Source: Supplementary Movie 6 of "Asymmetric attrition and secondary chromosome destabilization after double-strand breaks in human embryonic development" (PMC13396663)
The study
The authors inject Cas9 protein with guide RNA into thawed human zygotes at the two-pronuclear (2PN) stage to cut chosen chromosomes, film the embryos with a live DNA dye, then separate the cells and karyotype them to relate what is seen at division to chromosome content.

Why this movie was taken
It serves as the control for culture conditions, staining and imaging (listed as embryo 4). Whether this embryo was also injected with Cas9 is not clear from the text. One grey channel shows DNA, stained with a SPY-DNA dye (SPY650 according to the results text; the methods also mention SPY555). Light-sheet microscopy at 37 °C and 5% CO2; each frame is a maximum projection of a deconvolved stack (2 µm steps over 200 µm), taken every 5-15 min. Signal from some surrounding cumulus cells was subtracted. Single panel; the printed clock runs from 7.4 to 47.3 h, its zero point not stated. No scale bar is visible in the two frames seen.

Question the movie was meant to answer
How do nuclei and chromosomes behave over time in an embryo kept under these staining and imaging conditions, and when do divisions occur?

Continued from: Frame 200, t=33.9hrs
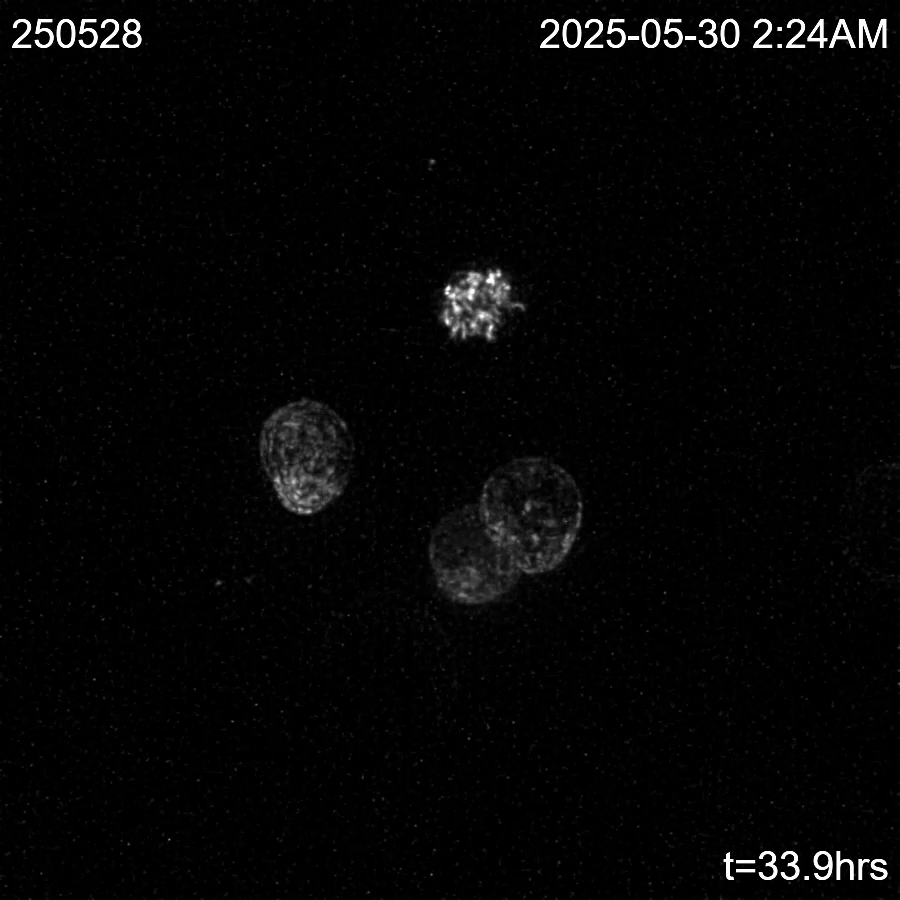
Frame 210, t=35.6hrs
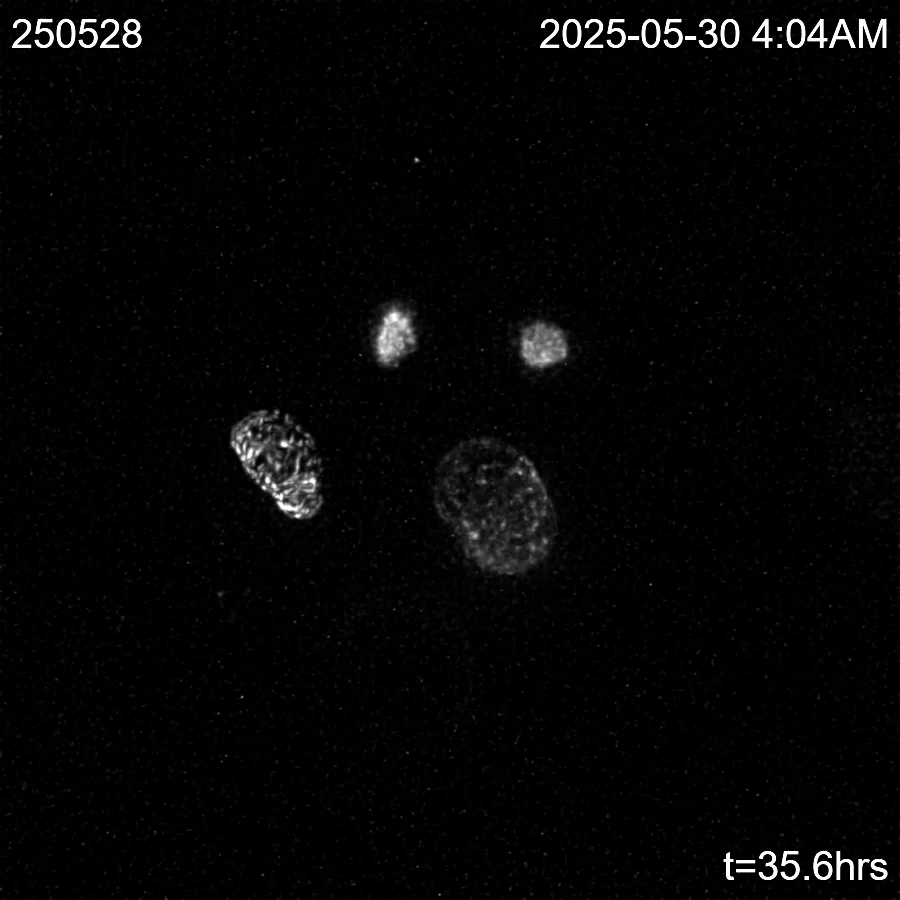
The first of the four cells completes chromosome segregation in its third mitosis. Its chromosomes tighten from a bristly band with protruding arms at 34.3 h into a compact disc at 35.1 h, probably a metaphase plate turned toward the viewer. Within about 10 minutes the spindle has split them into two sets, and their spacing roughly triples by 35.6 h, fitting late anaphase or telophase. Breakdown to anaphase took about 1¼ to 1½ hours, shorter than the roughly two hours of the zygote's first mitosis. No lagging chromosome or bridge is visible, although projection could hide one; cytokinesis itself is unseen.

The tapered nucleus now enters prophase: between 35.3 and 35.6 h its fine texture becomes sharp, bright threads as it shrinks. Its narrow end condenses in step, so both parts share the same mitotic signal.

The central nucleus has still not condensed, so a cell of the probable lagging lineage has overtaken it. Its overlap with the lower nucleus deepens, most likely by projection rather than fusion.

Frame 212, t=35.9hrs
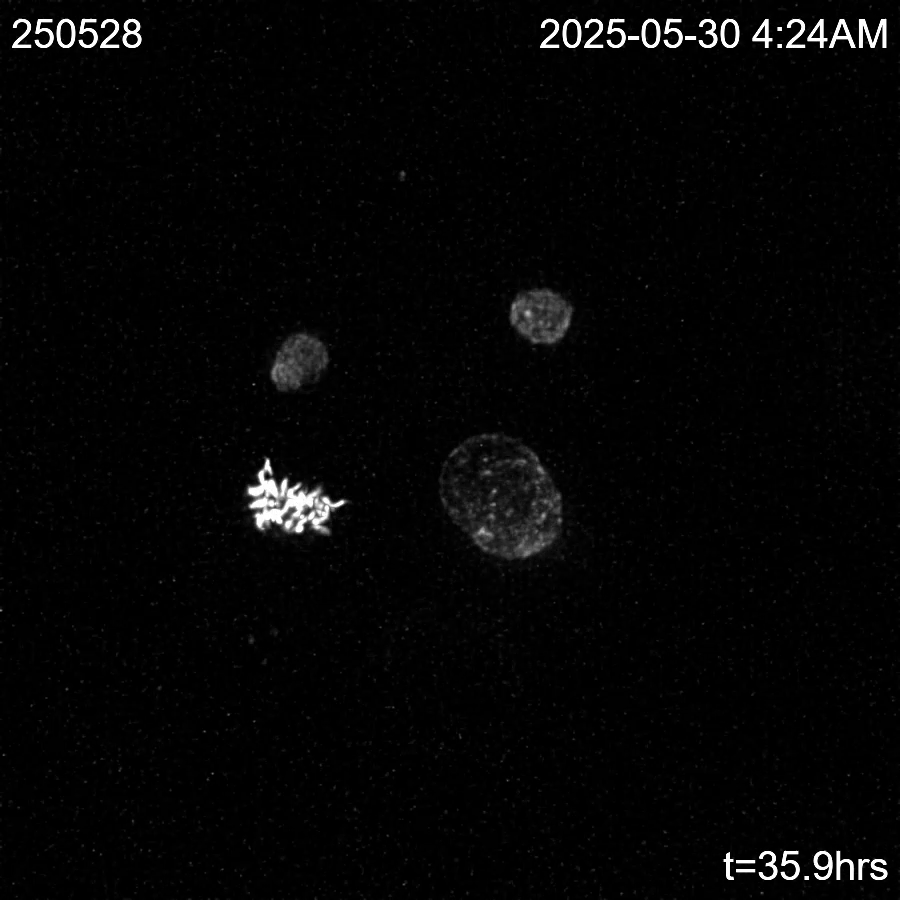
The tapered nucleus's cell enters prometaphase, while the first cell to divide rebuilds two nuclei. Within 10 minutes of its sharp-thread prophase, the tapered outline disappears and its chromosomes collapse into a compact cluster, with a small group trailing at the former broad end. Ten minutes later the cluster opens into a bristly band of separate rods with no detached piece visible, so the stragglers have probably been drawn in by microtubules. The narrow end is no longer distinct, suggesting one spindle has gathered both parts, as in the earlier multinucleated sister.

The two new daughter nuclei dim, swell and gain smooth outlines within 20 minutes, fitting envelope reassembly and decondensation. One develops a small lobe, perhaps from chromosomes enclosed unevenly. They also move about two-thirds farther apart, probably through spindle elongation and separation of the daughter cells.

The central and lower nuclei stay uncondensed; an arc crossing their overlap supports two stacked nuclei rather than fusion.

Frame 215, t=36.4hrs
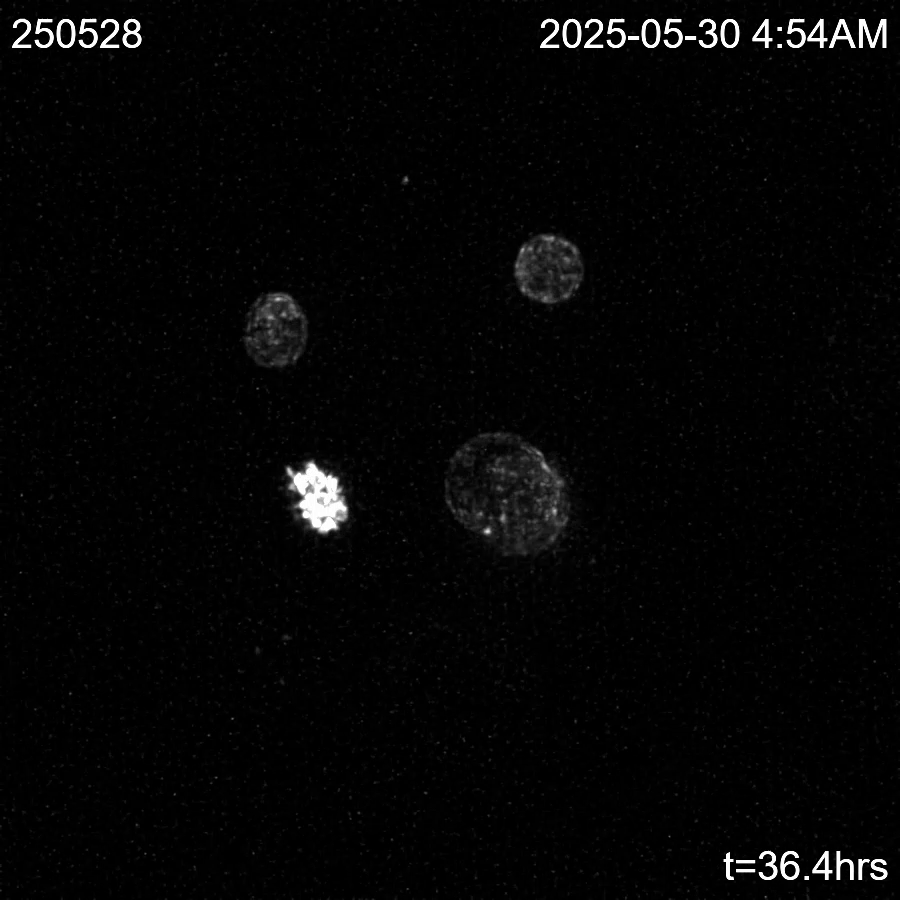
The formerly tapered nucleus's cell is drawing its chromosomes together and has probably reached late prometaphase or early metaphase about 40 minutes after envelope breakdown. Its bristly band still shows separate arms at 36.1 h, then rounds into a tight disc and ends as a narrower, denser mass with one arm protruding. This fits kinetochore microtubules pulling the chromosomes toward the spindle equator, while the changing outline suggests that the spindle also turns. The chromosomes have not split into two sets, and no detached piece is visible.

The new daughter nuclei keep inflating, presumably by nuclear import, and their chromatin opens into a fine network with a clearer rim. The small lobe in one merges into a smooth outline by about 36.3 h, so it was probably a passing irregularity of reassembly, though rotation could hide it. Their separation slows, increasing only about 15%.

The central and lower nuclei shift across each other without condensing, which further supports stacking and shows their cells still in interphase.

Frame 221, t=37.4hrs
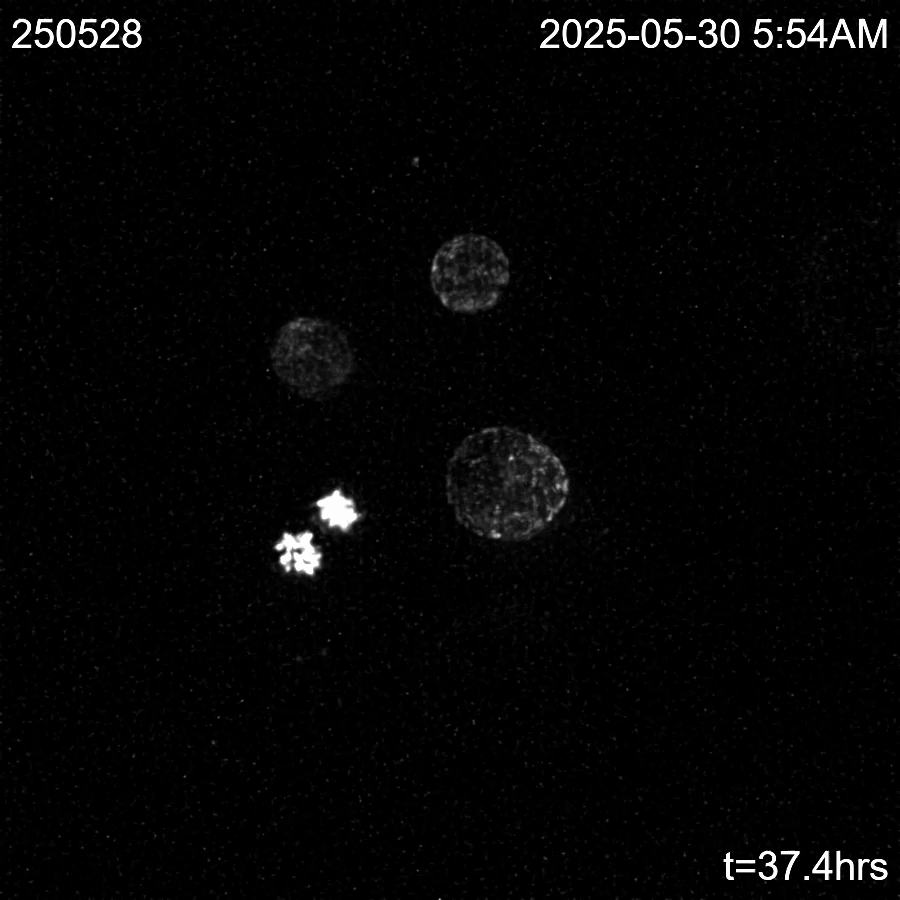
The formerly tapered nucleus's cell enters anaphase between 37.3 and 37.4 h, about 1½ to 1¾ hours after envelope breakdown, slightly longer than the first cell took. Its chromosomes hold a compact mass until 37.1 h, probably a metaphase plate waiting for the last kinetochores to attach. At 37.3 h they open into a round disc of separate rods, either the plate turned toward the viewer or sister chromatids just parting. Ten minutes later, two compact sets of similar size stand clearly apart, with no laggard or bridge visible. Both look like rosettes, so the spindle is probably tilted toward the viewer, which would hide part of the separation and possibly a stray chromosome.

The first cell's daughter nuclei keep swelling and become rounder, one also dimming. They move about a third closer in projection, probably through embryo rotation or cell rearrangement.

The central and lower nuclei now overlap almost completely, making fusion harder to exclude here; their chromatin remains largely uncondensed, with bright beads along the rim.

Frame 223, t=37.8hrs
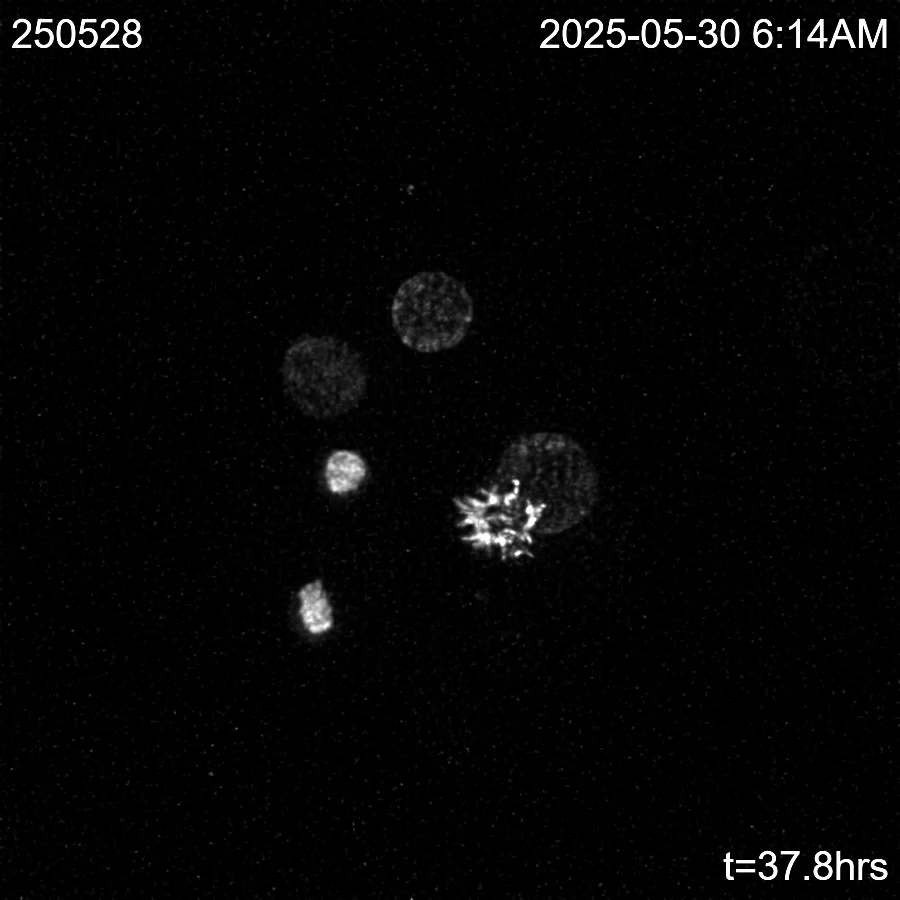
The third of the four cells enters mitosis, which shows that the stacked central and lower nuclei were separate. One keeps a smooth outline and diffuse chromatin while the other condenses alone, arguing against fusion and against a shared cytoplasm, where mitotic signals would normally spread. Followed through the overlap, the condensing one is most likely the crisp-rimmed central nucleus, probable sister of the first cell to divide, and the diffuse one the lower nucleus. Beads line its rim at 37.4 h; 10 minutes later they have become a ragged cluster of short rods about two-thirds the nucleus's width. Envelope breakdown therefore probably falls between 37.4 and 37.6 h. By 37.8 h the rods form an open ring with arms pointing outward, and microtubules have yet to gather them. Prophase seems faster than in the first cell, though stacking may have masked early condensation.

The second cell to divide passes through late anaphase into telophase. Its sets tighten, then move about 2.4 times farther apart, mostly in the last 10 minutes, as spindle elongation and probably reorientation would produce. Both then dim and smooth, fitting early decondensation and envelope reassembly. No laggard or bridge appears between them.

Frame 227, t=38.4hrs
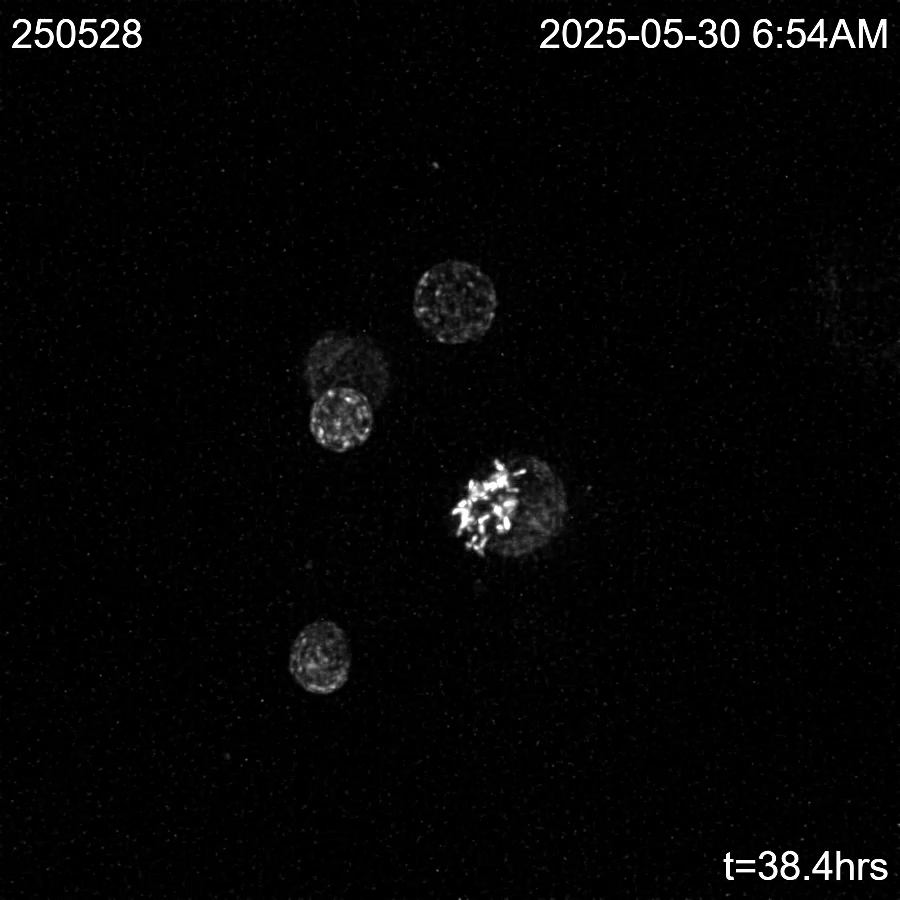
The third cell remains in prometaphase, roughly 50-60 minutes after envelope breakdown, with its chromosomes still congressing. Its open ring of long, bent rods closes by 38.1 h, then becomes an elongated band of shorter, thicker rods. This fits continuing chromosome compaction, probably by condensin, while microtubules draw chromosomes inward. The second cell had a tight mass at a similar stage, so this one may be slower, although spindle tilt could also spread its chromosomes. The adjoining nucleus stays diffuse, strengthening the case for separate cytoplasm. A faint DNA patch nearby does not visibly condense; it could be polar-body DNA, a micronucleus or extracellular remnant.

The second cell's daughters have returned to interphase. Their compact sets swell, dim, and gain speckled chromatin and clear rims, fitting import through rebuilt envelopes. One keeps a small protrusion until about 38.1 h, then smooths, so it was probably a reassembly irregularity. Their spacing grows another 70%, mostly by 38.1 h, as the daughter cells probably separate.

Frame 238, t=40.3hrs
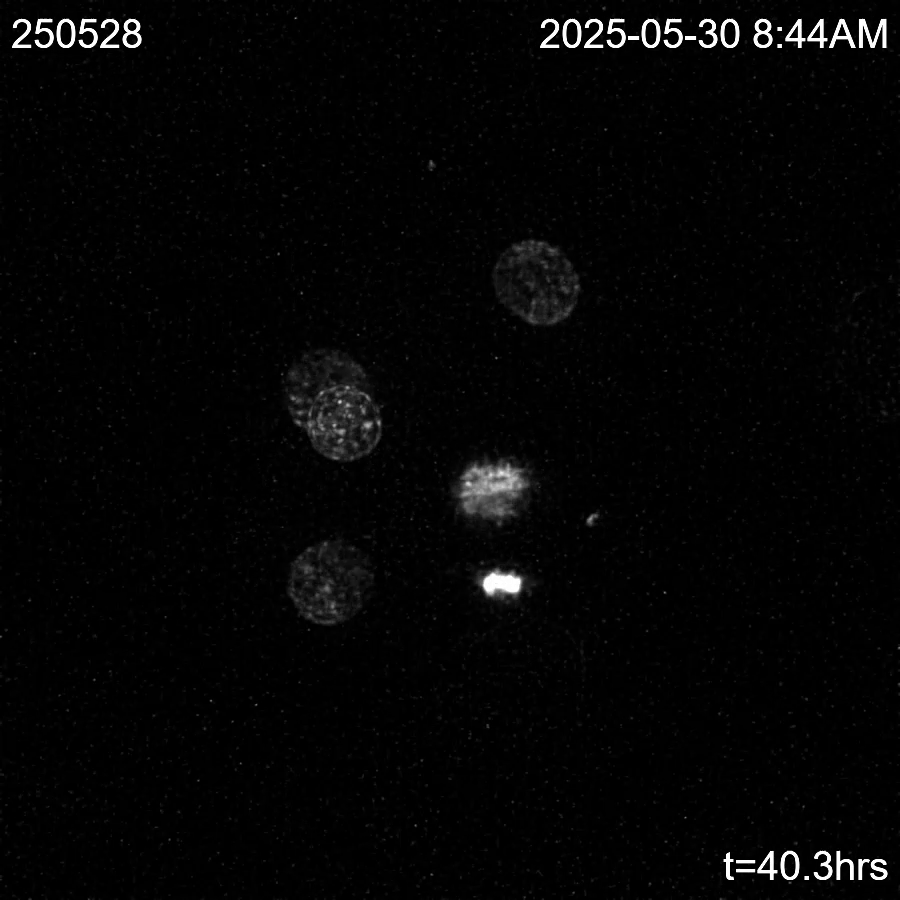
The fourth and last cell enters its third mitosis, and the third cell segregates its chromosomes. The fourth cell, most likely the lower nucleus, gains strands along its rim by 39.1 h and is a compact, bristly cluster by 39.3 h, so its envelope broke down in those 10 minutes. The third cell's chromosomes already line up as an edge-on bar at 38.9 h, vanish at 39.1-39.3 h and return in place, so that loss is an imaging or processing gap.

The bar persists to 39.8 h. At 39.9 h two parallel bands flank a gap, and by 40.3 h a small, compact bar lies well apart, one segregated set in late anaphase. Its partner probably overlaps the fourth cell's hazy, striated mass, which could hide a laggard. Breakdown to anaphase took about 2¼ to 2½ hours, clearly longer than in the first two cells.

A thin DNA strand appears nearby at 39.1 h, then shortens to a thick, bent rod resembling a condensed chromosome. It is never seen leaving either cell's chromosomes, but both were partly hidden then. A stray chromosome or fragment and extracellular DNA debris both remain possible.

The four daughter nuclei stay in interphase, and the second cell's pair swells most.

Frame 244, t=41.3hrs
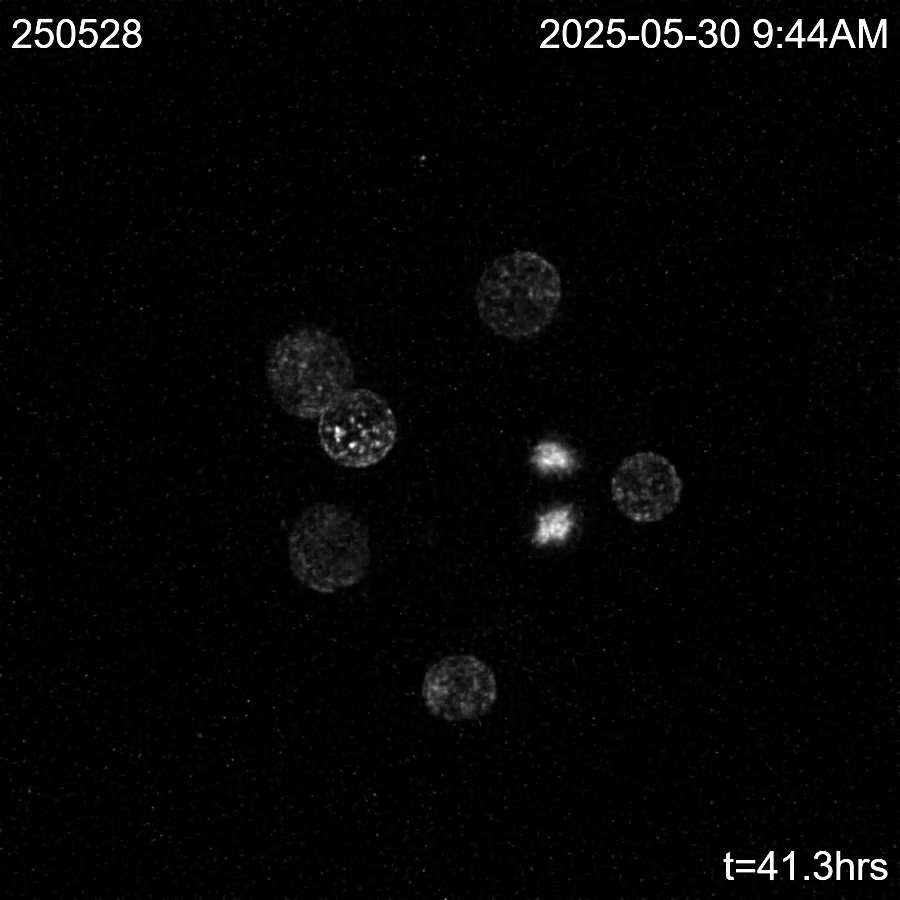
The fourth and last cell enters anaphase, so all four have now segregated their chromosomes in the third mitosis, about six hours after the first did so. Its mass stays broad and ragged until 40.9 h, lengthens into two probable bands by 41.1 h, and parts into two compact sets by 41.3 h. Breakdown to anaphase took roughly 1½ to 2 hours. No laggard or bridge is visible between the sets, although projection could hide one. The embryo now holds six interphase nuclei plus these two sets, but cytokinesis remains unseen.

The third cell's missing set emerges from the fourth cell's chromosomes by 40.4 h, confirming their overlap. Both its sets become small round nuclei by 40.6 h, then swell, dim and move farther apart as chromatin decondenses and the daughter cells probably separate. In the same 10 minutes to 40.6 h the bent DNA strand fades to about half its brightness and spreads. Decondensing in step with the third cell would fit a stray chromosome from it, but a turning piece of debris could look the same.

One of the second cell's daughter nuclei becomes more strongly spotted, perhaps with compact heterochromatin, though rotation or depth could contribute. Its round outline makes mitotic entry unlikely.

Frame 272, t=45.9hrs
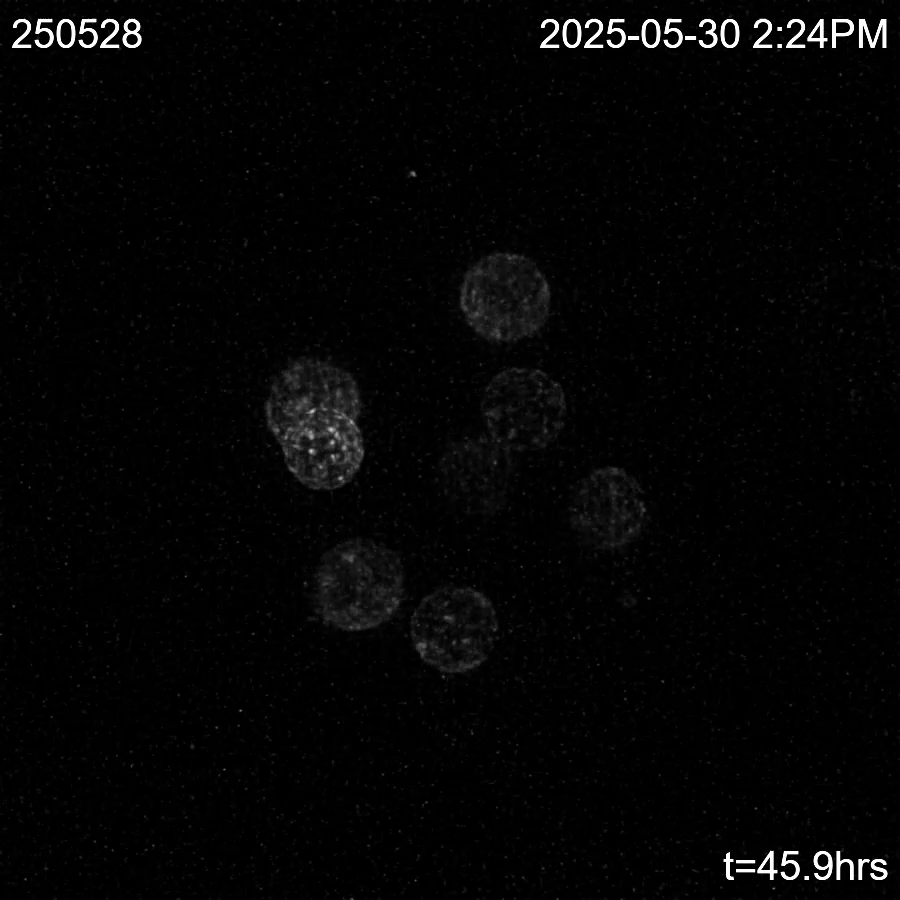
The embryo completes nuclear reassembly after its third mitosis and now has eight main nuclei in interphase, presumably one in each of eight cells. The fourth cell's two compact sets become smooth nuclei within about 30 minutes. One is the faint nucleus nearer the centre, the other the small, dense one beside one of the third cell's daughter nuclei. By 42.1 h or a little before they lie over three times farther apart than the sets did, fitting spindle elongation and daughter-cell separation, then draw closer in projection as nuclei shift. Both swell and dim as chromatin decondenses; the central one fades so much that depth probably contributes.

All eight look round and single, unlike the multinucleated sister at the two-cell stage. The bent DNA strand touches the edge of a third-cell daughter nucleus at 41.4 h in projection, then can no longer be followed; it may be hidden, decondensed or drifting away. A small, faint ring visible from about 41.6 h near the outer new daughter could be polar-body DNA, a micronucleus or debris.

The spotted nucleus keeps bright points throughout; they change in size and fade in some frames, probably through rotation and overlap with its neighbour. No nucleus visibly enters a fourth mitosis.

